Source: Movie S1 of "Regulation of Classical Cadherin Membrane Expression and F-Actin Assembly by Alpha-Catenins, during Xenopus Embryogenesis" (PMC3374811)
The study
The authors deplete alpha-E-catenin or alpha-N-catenin, proteins of the cadherin cell-adhesion complex, in Xenopus laevis embryos, and test what each does for cadherins, actin filaments and tissue movements in the neural ectoderm and the non-neural ectoderm (future epidermis).

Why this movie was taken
It follows the outside of living embryos after alpha-E-catenin depletion in one half. One cell of the two-cell embryo received 10 ng of a morpholino that blocks alpha-E-catenin translation; the other half serves as an internal comparison. Embryos were cultured in 1xMMR after gastrulation. The view is ordinary colour light microscopy of whole embryos; no fluorescent marker is mentioned. Five embryos lie in a row on a mesh. There are no labels: the caption does not say which side was injected, or whether any embryo, such as the one on the far right, is an uninjected control. Photographs were taken every 5 min; 48 frames would be about 4 h if each is one photograph. No clock or scale bar is visible; the exact starting stage is not stated.

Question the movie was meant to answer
How do the shape and surface of the embryo change over time when one side lacks alpha-E-catenin, and do the two sides differ?

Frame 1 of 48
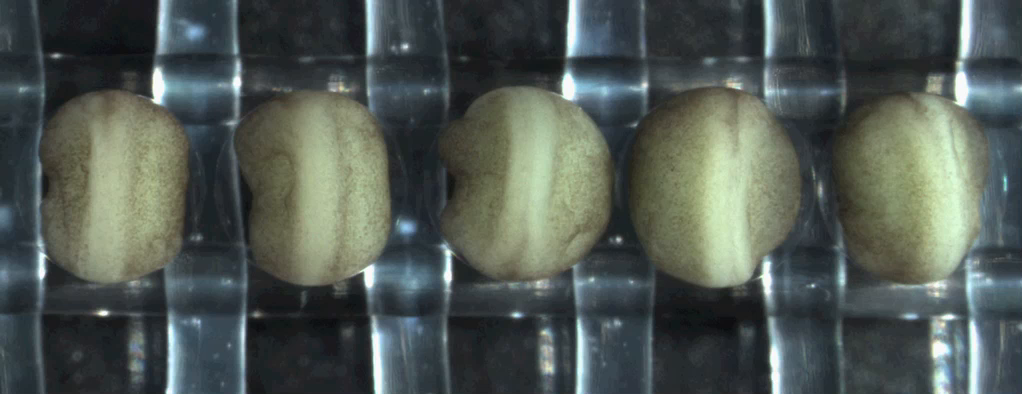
These are *Xenopus laevis* embryos after gastrulation, probably late neurulae in dorsal view. The neural ectoderm normally narrows, folds and closes into a tube along the dorsal midline, while the non-neural ectoderm spreads and stays taut as future epidermis. Both movements need cells to pull on one another. Cadherins hold neighbours together, and alpha-catenin connects cadherin complexes to the actomyosin cortex, so contraction in one cell can become tension across the sheet. The morpholino blocks new alpha-E-catenin synthesis in roughly one half, testing whether that half can keep its shape and its surface intact. The 1xMMR is saltier than the usual dilute culture medium and probably helps protect fragile embryos; in zebrafish lacking alpha-E-catenin, isotonic medium prevented most tissue rupture (PMC5087688).

At the start, each embryo is a coherent body with a pale strip running along it, most likely the dorsal axis with the neural tissue closed or closing; an uninjected embryo in the study's second movie carries a similar pale band beside its closing midline. Fine grooves along the strip in the fourth and fifth embryos may mark the neural midline or fold edges. Left-right differences are already present: one flank is indented in the first three embryos, shallowly in the first two (about 6% of body width) and more deeply in the third (about 11%), with a curved crease beside the indentation in the second. The opposite flank is full in the third but merely flattened in the first two. This could reflect weakened ectoderm that buckles, but the injected side is unknown, and a single frame cannot separate that from earlier gastrulation defects.

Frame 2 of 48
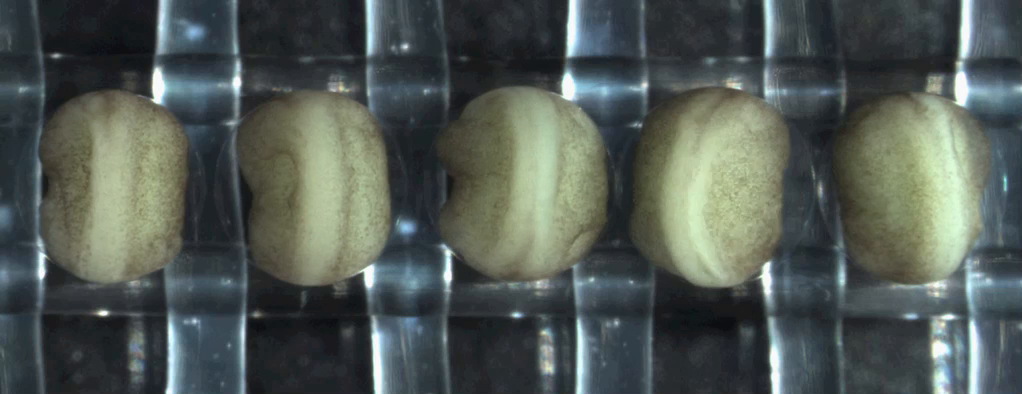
The fourth embryo has rolled about its long axis rather than remodelled its tissues. Its pale dorsal strip now lies nearer the opposite flank, and ectoderm that was mostly hidden faces the camera. A shift this large in about 5 min is far too fast for convergent extension or neural folding. Beating cilia on the young epidermis could turn it, as they do in other late *Xenopus* neurulae, but a jolt or passive resettling is also possible.

The roll is informative because the exposed flank is flattened and slightly indented at its margin, and a pale ridge curves along its border with the dorsal strip. This embryo is therefore also asymmetric, which its first view largely concealed. Weak ectodermal tension might produce that shape, but the injected side remains unknown. The first three embryos keep their flank notches with little change, so these notches are not brief contractions. The coarser speckling on the turned flank may just be the new viewing angle, and no cell shedding is visible.

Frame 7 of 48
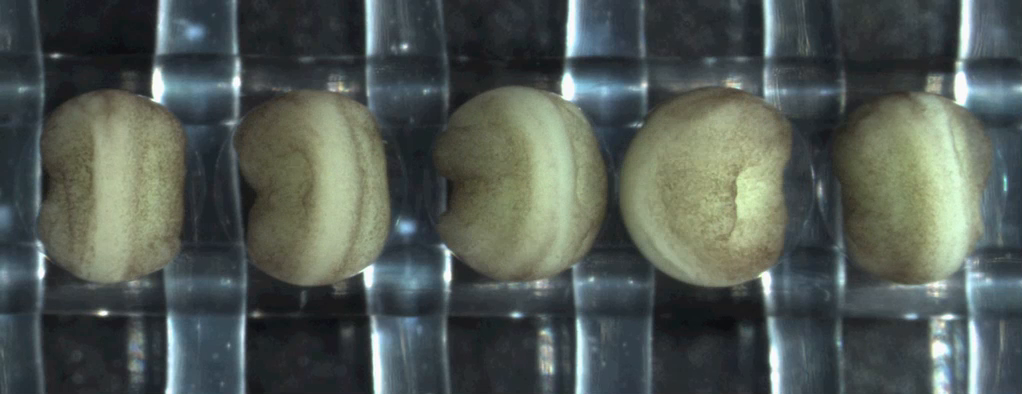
The fourth embryo's roll has exposed what is probably a break in its non-neural ectoderm. It turned fastest in the first two steps, then slowed, carrying the dorsal strip toward the far margin and bringing a smooth pale patch into view. The pigmented surface layer ends at the patch along a sharp, irregular edge, so the patch is probably yolky inner tissue left bare where the sheet has parted or retracted. The edge was visible as soon as that flank turned upward, so the lesion was revealed, not opened, by the roll. The flank indentation noted earlier may therefore be the rim of a gap rather than buckled intact skin. Lost alpha-E-catenin could produce this by weakening cell contacts, but a deep fold or a blastopore that never closed remains possible.

The second and third embryos turn more slowly, showing more of their notched flanks; their apparent notch deepening is partly viewing angle. The first and fifth change little. No embryo visibly heals or sheds cells.

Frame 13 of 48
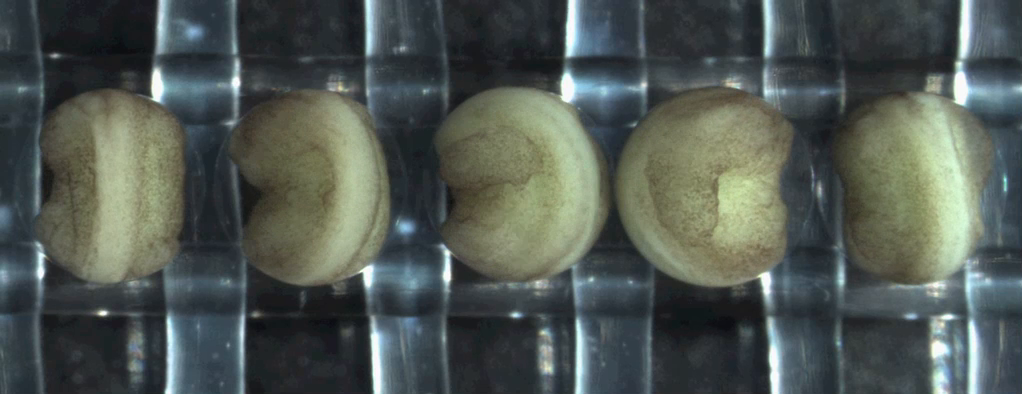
The break in the fourth embryo is being turned into view, with no sign that it tears wider. The bare patch looks broader, yet its length along the body stays constant, and its pigmented edge and the outer limit of the speckled ectoderm shift the same way. Their spacing shrinks by about 13%, as expected when that ectoderm rolls away from the viewer and is foreshortened. The speckled limit has also become crisper, so this ectoderm may differ from its smoother neighbours or be separating from them, although changed lighting on the turned flank could contribute.

The third embryo rolls most clearly, carrying its dorsal strip to the far margin. An irregular dark edge now runs inward from its notch beside speckled ectoderm, resembling the fourth's lesion and suggesting a shared defect, perhaps cells losing junctional tension. The second turns likewise. In all three, the deformed flank comes up, so altered weight distribution could turn them as well as cilia.

The first embryo hardly turns, but the crease between its strip and notched flank sharpens, consistent with local buckling. The fifth stays nearly unchanged, and no gap visibly closes.

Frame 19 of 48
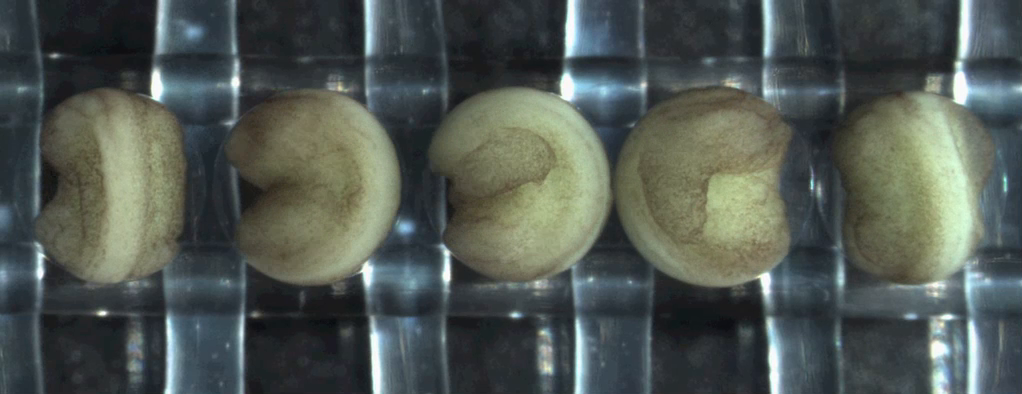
The deformed ectoderm keeps its gaps without healing them, while the embryos go on rolling. In the third embryo, speckled ectoderm now stands out as a tongue that ends abruptly in an irregular dark rim near the centre of the exposed flank, with smoother, paler tissue beyond. The tongue travels toward the far margin at nearly constant size, so the sheet is mainly being turned into view, not visibly retracting. Its sharp border on the other side, like that in the fourth embryo, may mark where depleted cells meet better-connected neighbours, though a boundary between tissue types is equally possible.

The second embryo carries the grooves beside its strip out of sight, revealing a deep, folded notch but no clear bare patch, so severe buckling can occur without an obvious opening. Its strip now follows the convex rim opposite the notch; my dorsal label for it remains an inference.

The fourth's gap looks wider, chiefly from slow rolling. The first embryo, almost still until now, begins to roll: its strip moves away from the notched flank at a pace that rises to about 1-2% of body width per 5 min, and the notch opens to view. The fifth barely changes.

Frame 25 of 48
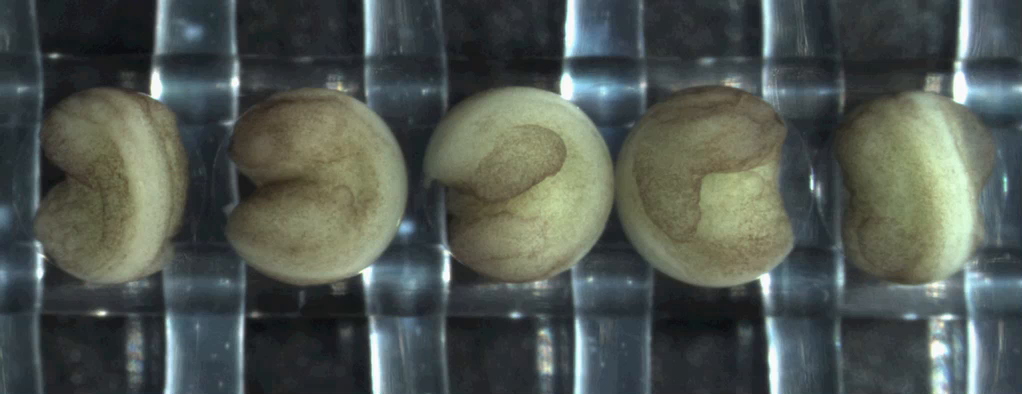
The first embryo's roll speeds up sharply. It turns by about 1-2% of its width per 5 min for most of the interval, then by 4% and 7% in the last two steps, carrying its pale strip toward the far margin and its notched flank into view. Much of the apparent deepening of its notch is therefore viewing angle. Faint envelopes around several embryos suggest they turn inside their vitelline membranes; beating cilia could drive this, but a top-heavy body tipping toward a more stable position would also accelerate in this way.

The third embryo shows a change that rolling explains less well: over about 30 min, the end of its speckled tongue gradually loses its ragged corner and becomes a smooth, dark-rimmed lobe. Probably the cells at that edge are contracting or the poorly anchored sheet is rounding up, but the edge does not advance to seal the paler tissue. The fourth's gap stays open, and its edge shifts only slightly.

In the second, the notch lips draw closer, perhaps partly through rotation. A small pale projection appears on one lip at about 1 h 50 min and enlarges through the next two frames; extruded cells are possible, but I cannot identify it. The pale end of the third also forms a small knob. The fifth's flank indentation deepens slightly, so it too is probably not a normal control.

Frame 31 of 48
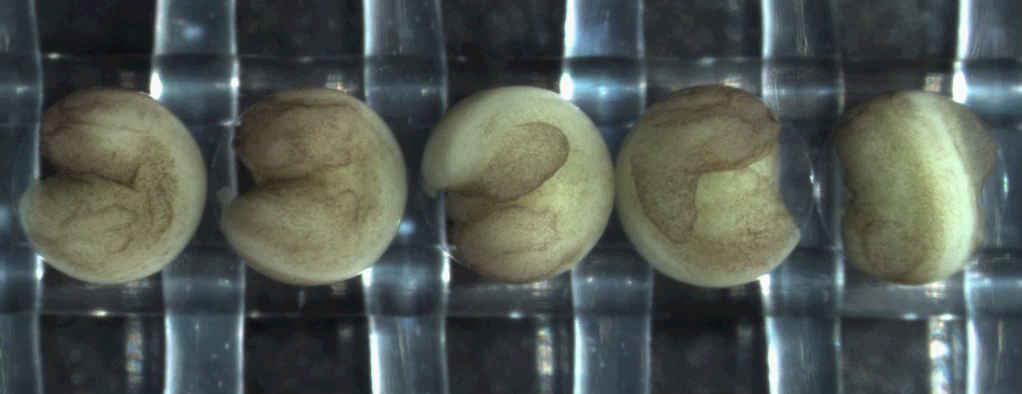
The first embryo comes close to finishing its roll, holding its fast pace of about 6-7% of body width per 5 min for some 20 min and then slowing smoothly. Its pale strip now lies around the convex rim, like the second embryo's, and the deformed flank faces up. Four embryos have now turned once, each bringing the deformed flank up, and then slowed; that fits uneven bodies settling better than continuous ciliary spinning. The exposed flank is creased but has no clear bare patch: the notch ends in a sharp cleft, and a long crease with fine cross-wrinkles borders the speckled ectoderm. Such wrinkling suggests a slack or compressed sheet, as might occur if weakened alpha-E-catenin linkage lets it buckle.

The second embryo is also probably losing cells. The pale projection on its notch lip swells more than fourfold in area into a soft-edged clump, still attached and confined near the envelope.

The second and third embryos barely turn, yet their notch lips edge closer, and a lobe of the fourth projects farther beside its gap. Probably the convex side is lengthening more than the notched side, bending the body into a C; this would narrow the notch without healing it. The fourth's gap stays open and the third's smooth-rimmed tongue persists. The fifth changes little. With most embryos turned, the two halves can no longer be compared directly.

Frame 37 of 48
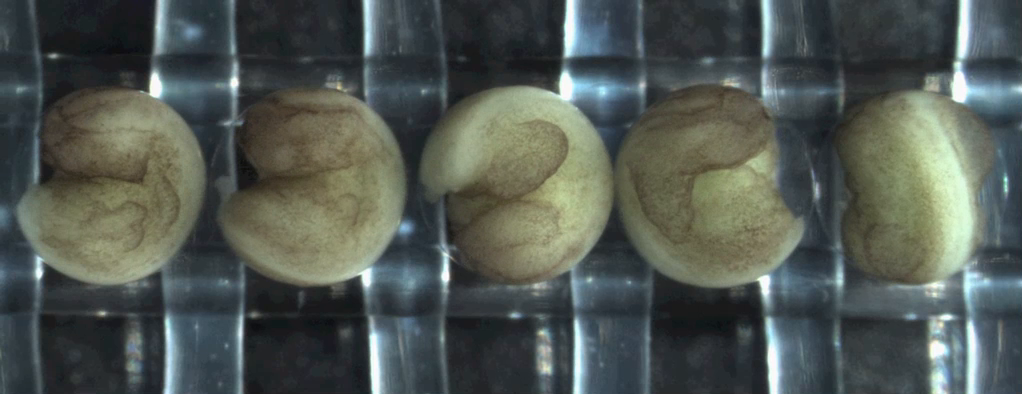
With rolling nearly over, the embryos are now mostly changing shape and surface. In the fourth, the bare patch does not close from its edges: the rims on either side come only about 3% nearer. Instead, the half of the patch nearer the drawn-out lobe turns duller and more speckled, while the other half stays pale. Pigmented cells may be spreading thinly over it, or its own surface cells may be gathering pigment as they contract; shading on the curved flank could add to this. Pale tissue remains exposed, so this is not healing. The lobe beside the notch juts farther out, as expected if the convex dorsal side keeps lengthening while the deformed flank does not.

The first and second embryos support that bending: their notches tighten into narrow clefts, and folds beside them deepen, as expected if a weakly tensioned sheet is compressed on the inside of a curve. In the third, the lobe beside the smooth-rimmed tongue rounds up, but the tongue neither spreads nor retracts. The fifth's flank indentation sharpens above a rounded bulge, perhaps a milder form of the same defect, although slight turning contributes.

The surface also gives way at the body ends. The second's pale clump grows by another two fifths, and the third's pale tip loses its smooth outline and frays, so loose or extruded cells are likely in both.

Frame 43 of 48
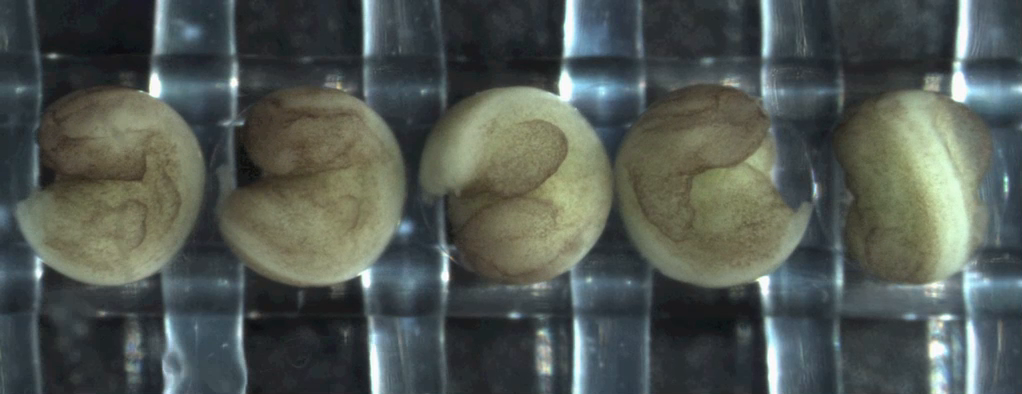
The dorsal axis keeps lengthening while the deformed flank lags, most clearly in the fourth embryo. There, the lobe beside the gap draws out gradually into a pale, tapered tip that reaches the envelope. Because this tip continues the pale dorsal strip, it is probably one end of the axis, perhaps the forming tail, rather than displaced flank skin. Convergent extension can lengthen the axis, as known from other *Xenopus* work, and confinement by the envelope may add to the C-shaped bend; in plakophilin-3-depleted *Xenopus*, prolonged entrapment in the envelope leaves the body curved (PMC3320641). The fourth's bare patch dulls further in both halves and keeps its rims, so no smooth seal has formed.

The fifth embryo rolls slowly, and backward compared with its slight earlier drift. This brings more of its far flank into view, where a pale, translucent swelling now bulges from the margin. A fluid-filled blister or loosened ectoderm would look like this, but I cannot tell which. Its near-side indentation sharpens while the rim of its rounded bulge turns away and fades.

The first and second embryos tighten their clefts only a little, and the third's tongue barely changes, so the folds are nearly stable. Their surfaces are not: the second's clump stretches into a strand along the envelope, the first's pale tip becomes angular, and the third's stays frayed.

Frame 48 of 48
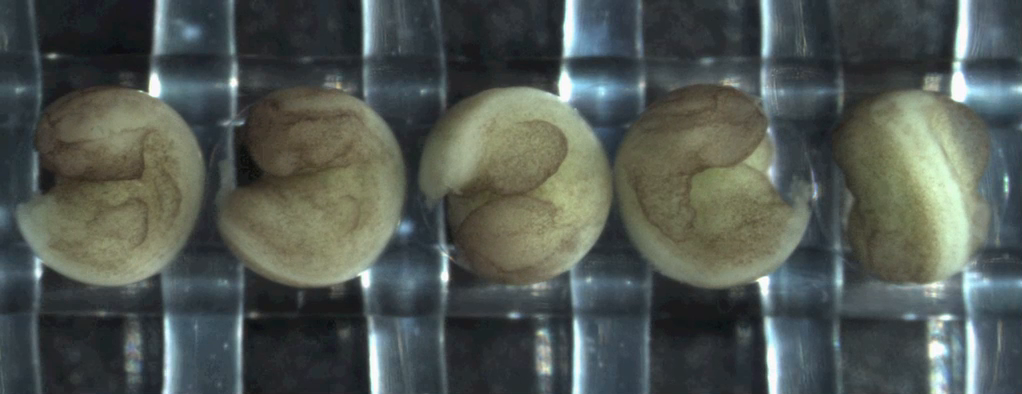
The fourth embryo loses tissue integrity at its drawn-out tip, in the most abrupt release of cells in the movie. The tip first thins into a narrow point along the envelope, then trails a faint wisp for about 10 min; within the last 5 min it becomes blunt and ragged beside a pale cloud, probably loose cells held within the envelope. Axis lengthening had pressed this tip against the envelope, so the ectoderm there may have given way under load. Weak alpha-E-catenin linkage between cadherins and actin would make such tearing easier; zebrafish lacking alpha-E-catenin also indent and then rupture at scattered sites, some near the forming tail (PMC5087688). Local cell death or abrasion could also cause it, and the tip is not known to be depleted tissue.

The second embryo's pale strand, by contrast, has stopped growing, and the third's frayed tip persists with a second small projection beside it. Surface failure at the body ends is therefore shared, but its pace differs among embryos.

The fourth's patch grows a little duller but ends the movie unsealed. The first and second keep their clefts with little change. The fifth keeps turning slightly, and the translucent swelling on its far flank becomes more prominent beside the indentation.

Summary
Cadherins join ectoderm cells, and alpha-catenin couples them to actomyosin, so contraction becomes tension across the sheet. These embryos, probably late neurulae, already had indented or flattened flanks at the start, so their defects arose earlier. The fourth rolled within 5 min and by 30 min exposed a sharp-edged pale patch, probably a break in the pigmented ectoderm. The second and third turned gradually through about the first 2¼ h; the first crept from about 1 h and turned fastest between about 1 h 50 min and 2 h 35 min. Each brought its deformed flank up and then slowed, which fits settling better than ciliary spinning, so much early "change" was viewing angle. The third's speckled tongue acquired a smooth, dark rim by 2 h.

From about 2.5 h, shape and surface changes dominated. The bodies curved into a C, probably because the axis lengthened while the deformed flank lagged; clefts narrowed and folds deepened. The fourth's patch became duller and more speckled but was never sealed. Loose-looking pale material appeared on the second's notch lip at about 1 h 50 min and grew for over an hour and a half, the third's tip frayed by 3 h, and the fourth's drawn-out tip broke up at 3 h 55 min. The fifth rolled slightly after 3 h, showing a translucent swelling on its far flank.

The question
The movie answers partly. It shows severe, lasting surface defects in a treated group: indentations at frame 1, a probable break from frame 7, an abrupt tongue edge at frame 25, and clefts, folds and an unsealed patch at frames 37 and 48. At frame 1, the indented and opposite flanks differ clearly in the third embryo and modestly in the first two. That fits one-sided weakening, but the injected side is unlabelled, no control is identified, and rolling hides the comparison side. The fifth is indented on both flanks at frame 48. The movie therefore cannot assign the defect to the depleted half, separate it from earlier gastrulation failure, or show altered cadherin, actin or tension. Zebrafish lacking alpha-E-catenin indent and then rupture (PMC5087688), a similar sequence in another species.

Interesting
The speckled tongue in the third embryo rounds off by frame 25 and then barely moves. Its margin may contract without adhering to the tissue beyond, or it may be a fold. Confidence is low to moderate. Lineage tracer, sections, and myosin and F-actin imaging would distinguish these, as would rescue with morpholino-resistant alpha-E-catenin.

The fourth's patch dulls and gains speckles between frames 25 and 48, first in the half nearer the drawn-out tip, while its rims come only slightly closer. Pigmented cells may spread thinly over it, its own cells may contract, or shading may change. Confidence is moderate for the dulling, low for cause. Tracking membrane-labelled cells would separate spreading from contraction, and laser cuts would test tension.

Pale material leaves or frays from the second from frame 23, the third by frame 37 and the fourth by frame 48. Axis extension against the envelope may tear weakened ectoderm, though abrasion or death could do the same. Confidence is moderate for loss of surface integrity, low for cause. Compare embryos with and without envelopes, with control morpholino, tracer and a cell-death stain.

